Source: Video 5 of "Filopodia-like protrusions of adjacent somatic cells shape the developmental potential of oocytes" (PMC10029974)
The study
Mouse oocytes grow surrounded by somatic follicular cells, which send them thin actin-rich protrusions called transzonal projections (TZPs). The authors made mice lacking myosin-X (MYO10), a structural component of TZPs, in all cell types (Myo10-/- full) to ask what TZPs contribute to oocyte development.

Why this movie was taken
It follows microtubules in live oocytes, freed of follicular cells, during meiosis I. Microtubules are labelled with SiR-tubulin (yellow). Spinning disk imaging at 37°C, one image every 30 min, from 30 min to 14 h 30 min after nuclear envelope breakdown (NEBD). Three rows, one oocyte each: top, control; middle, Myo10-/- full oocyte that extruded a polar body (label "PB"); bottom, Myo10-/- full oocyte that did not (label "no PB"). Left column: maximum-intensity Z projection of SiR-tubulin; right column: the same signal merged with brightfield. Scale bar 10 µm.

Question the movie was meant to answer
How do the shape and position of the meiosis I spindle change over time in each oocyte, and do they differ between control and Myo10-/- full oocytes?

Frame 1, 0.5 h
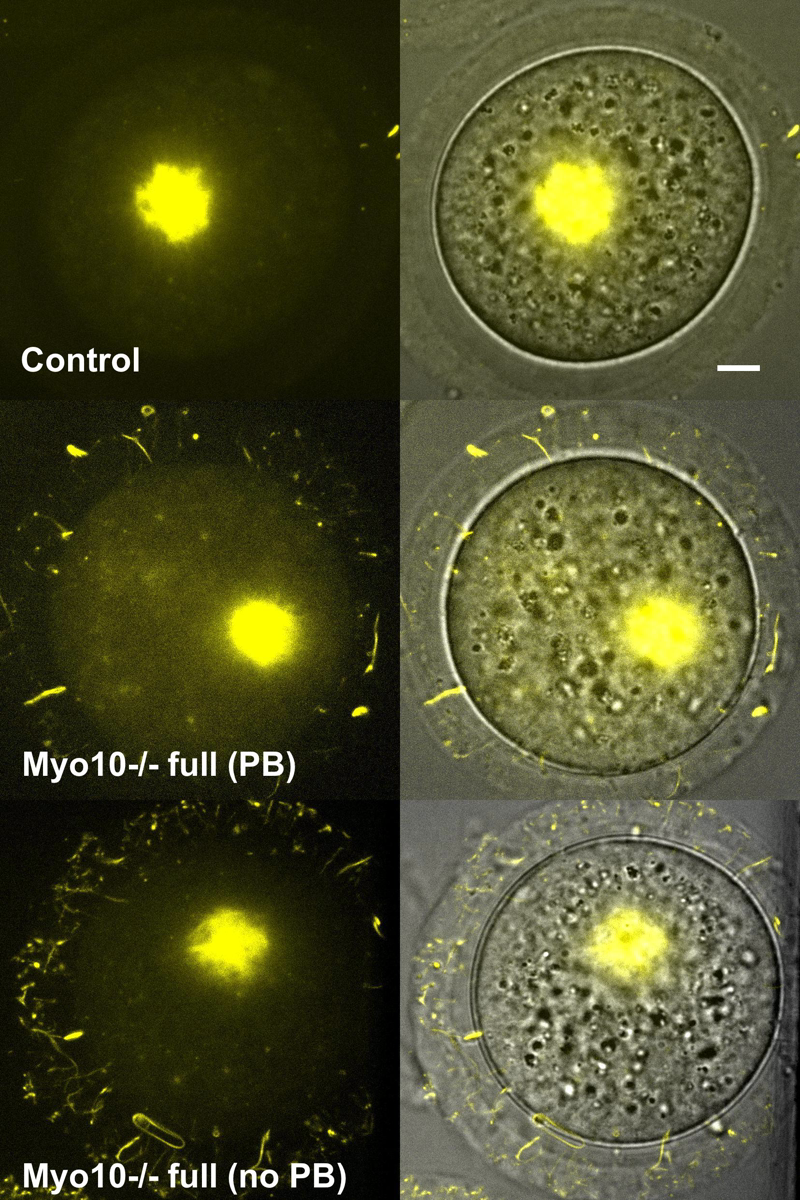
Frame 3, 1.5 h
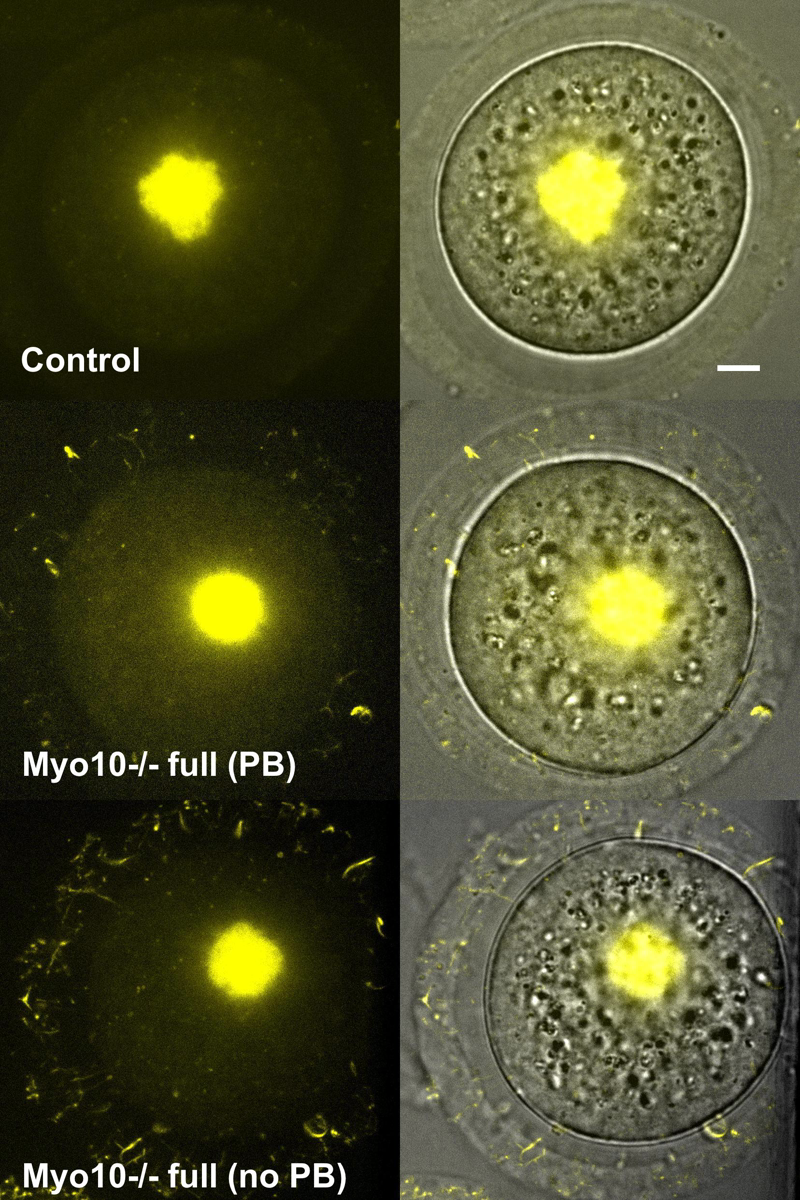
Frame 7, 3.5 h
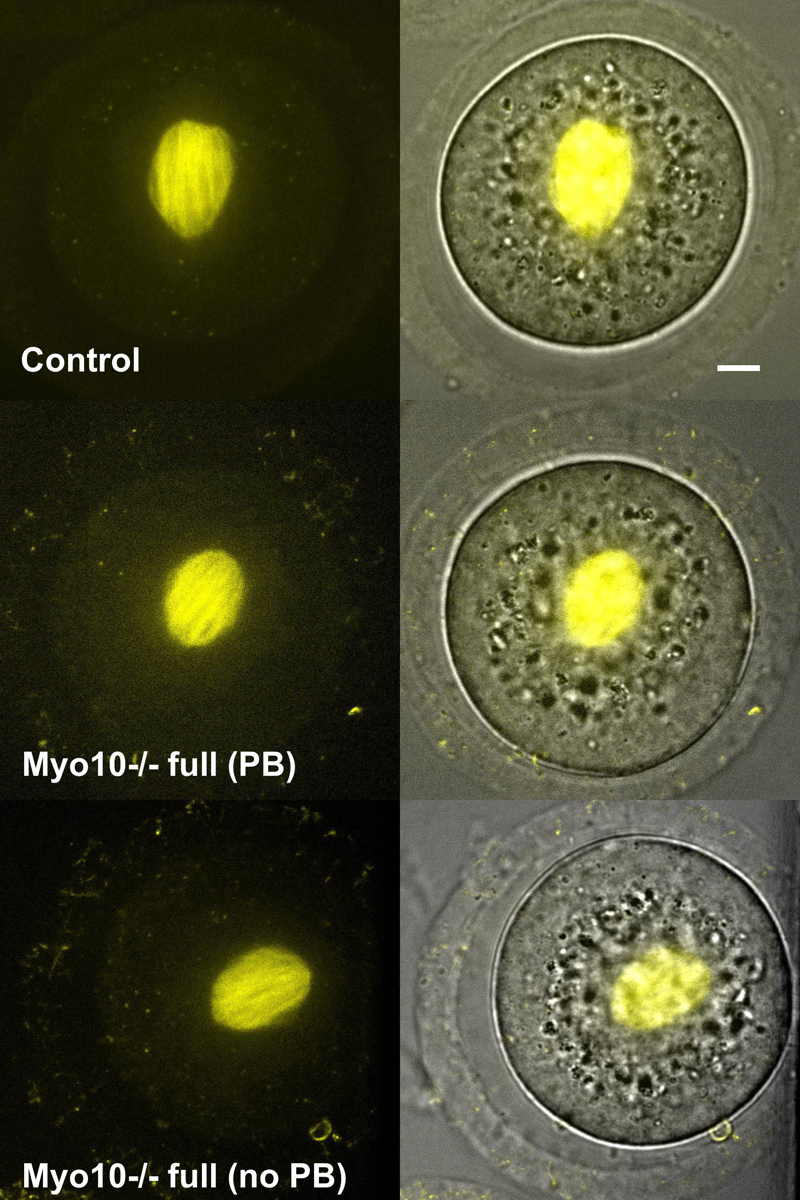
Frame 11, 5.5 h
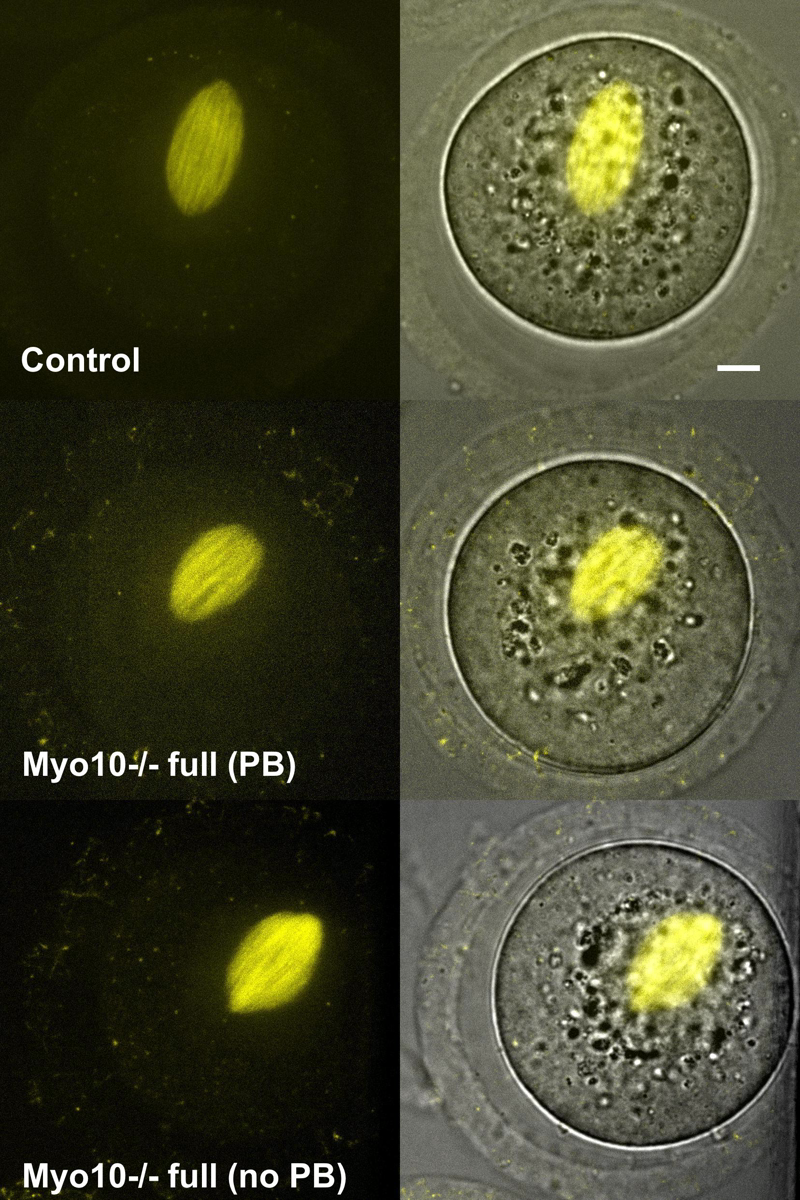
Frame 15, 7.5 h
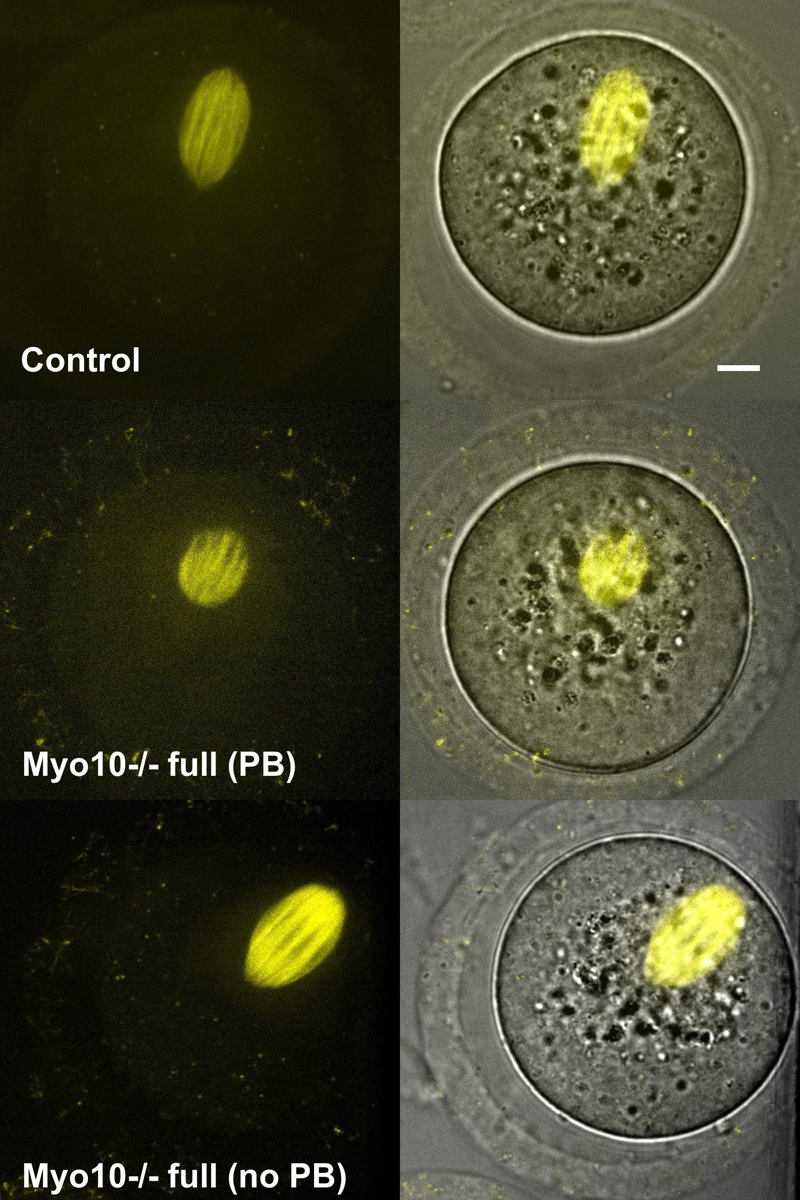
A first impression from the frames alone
Microtubule-containing protrusion remnants are conspicuous despite loss of MYO10. Many tubulin-positive filaments, some crossing toward the oocyte surface, are visible around both mutants at 0.5-1.5 h, but only a few around the control. If these are severed TZPs, follicular cells may make or keep a microtubule-rich class of protrusion without MYO10, perhaps as compensation. Display settings, dye uptake, crop and the efficiency of follicular cell removal may differ between rows, so the genotype link is only a hypothesis.

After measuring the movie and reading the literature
Microtubule-labelled bits in zona of two MYO10-null oocytes
The egg coats of two of two mouse eggs lacking myosin-X hold dozens of fading, microtubule-labelled dots and short strands, probably stumps of follicle-cell protrusions, while the one control egg shows almost none; image brightness does not explain it, but one control cannot tie it to the mutation.

First, what is missing: one control, no actin or follicular-cell marker, no second tubulin movie. The mutation cannot be shown to be the cause.

Follicular cells reach the oocyte through TZPs, usually described as actin-rich filopodia. Without MYO10 most are lost; actin and membrane labels show that few remain. SiR-tubulin, used here for spindles, also labels material in the zona of 2 of 2 mutant oocytes.

At 0.5 h, objects brighter than 15% of each row's own spindle contrast number 4 in the control, 39 in the mutant that extruded a polar body and 78 in the one that did not; 0, 7 and 21 are elongated. Mutant zona signal scaled into the control frame is still detected at matched gain (44-80 objects against 11 unspiked, noise threshold), and the control zona has no excess haze. Display settings are not the explanation.

What is this material? Clumps on the outer zona, arcs and loops resemble the few thick actin-positive TZPs of the knockout in Fig 1C, Fig 2F and Video 1. Pooled label sits on brightfield structures far more than rotated copies do. Three results weaken this. Most objects are dots (31 of 38 and 47 of 67). Only 8 of 20 strands in the no-PB oocyte point within 45 degrees of the radius, against 5 of 7 in the other. Those 20 strands alone do not match brightfield significantly. I therefore put cut TZPs with microtubules at about 70%, with fragments or unspecific dye as the main rival.

Label falls 4-8 fold in 3 h after recentring, while background and cytoplasm also dim. Dying stumps fit, but bleaching or dye loss may add. The same fall means that a control stripped somewhat earlier could look empty. Published wild-type mouse values run from a small minority of TZPs with microtubules to more than 80%, so an almost blank control may reflect lost microtubules. Compensation is untested.

The paper reports altered, actin-containing, functional remaining TZPs, and Fig 5A shows the strands, but it does not comment on their microtubules. My searches found no paper on microtubules in Myo10-null TZPs. What is new is small: microtubule label in zona remnants of two knockouts. Counting actin and tubulin together in both genotypes, intact and at a fixed delay after stripping, would settle it.

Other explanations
1. Display scaling alone. Against: spike-in and noise-normalised counts. Under 5%. Unequal exposure, dye load or Z range is not excluded.

2. Batch or handling: this control was stripped more completely, imaged longer after stripping, or lost its microtubules first. For: one control; pipette stripping and at least 1 h in dye; mutant signal falls 4-8 fold within 3 h, so a short delay could create the difference. Against: all rows are timed from NEBD; the neighbouring mutant zona agrees; stripped controls keep dense actin TZPs (Fig 1D). About 40% as a large contributor.

3. Fewer but thicker survivors that keep microtubules after cutting, with no rise in the number of microtubule-containing TZPs. For: Fig 2F, V1. About 40%; compatible with the best reading.

4. Compensation, a true increase of a MYO10-independent microtubule class. Nothing here tests it. About 15%.

5. Debris, follicular-cell fragments (ectopic cells in Fig S4C) or unspecific dye as the main source. For: mostly dots, weak radial order, a mobile perivitelline loop. Against: branched clumps and strands on the outer zona, brightfield match. About 25%.

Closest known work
Nearest: PMC10029974 (source, opened). Same oocytes; sparse, more visible, actin-positive, functional remaining TZPs. Left as new: that zona remnants in its 2 filmed knockouts carry microtubule label.
PMC13200047 (opened at keyword passages; Camsap3): more than 80% of wild-type TZPs contain microtubules with optimised fixation, usually shorter than the F-actin; tubulin-TZP density falls after the late secondary stage. Same: microtubules in TZPs. Differs: fixed follicles, no MYO10 passage found. It speaks against a mutant-specific microtubule class.
PMC8202234 (opened at keyword passages; review citing El-Hayek 2018): tubulin-rich TZPs in mice about two orders of magnitude fewer than actin-rich ones; Myo10 linked to GDF9-driven TZP formation. Differs: no Myo10 knockout.
PMC6362238 (opened at keyword passages): states that a small minority of TZPs contain microtubules.
PMC11142639 (opened at keyword passages; SMAD4): measures Myo10 mRNA, no microtubule passage returned.
PMC13735235 (not opened; abstract only): protocol for microtubules in TZPs.

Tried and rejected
Display gain as sole cause: rejected. Dense unresolved tubulin TZPs in the control: not supported by haze or 4x boost. Mostly radial, zona-spanning filaments: not supported; dots dominate and no-PB strands are not mainly radial. Brightfield coincidence of no-PB strands taken alone: not significant. Fading as pure microtubule loss: not separable from bleaching, dye loss or movement. The first fade curve used a fixed annulus and its PB floor near 13 probably includes label text; it was replaced by a recentred, text-free one. Automatic circle fits for the control were off, so circles were set by hand. V1, V4 and V6 as replicates: no tubulin label. Search for MYO10 loss with microtubule-rich protrusions found nothing relevant.

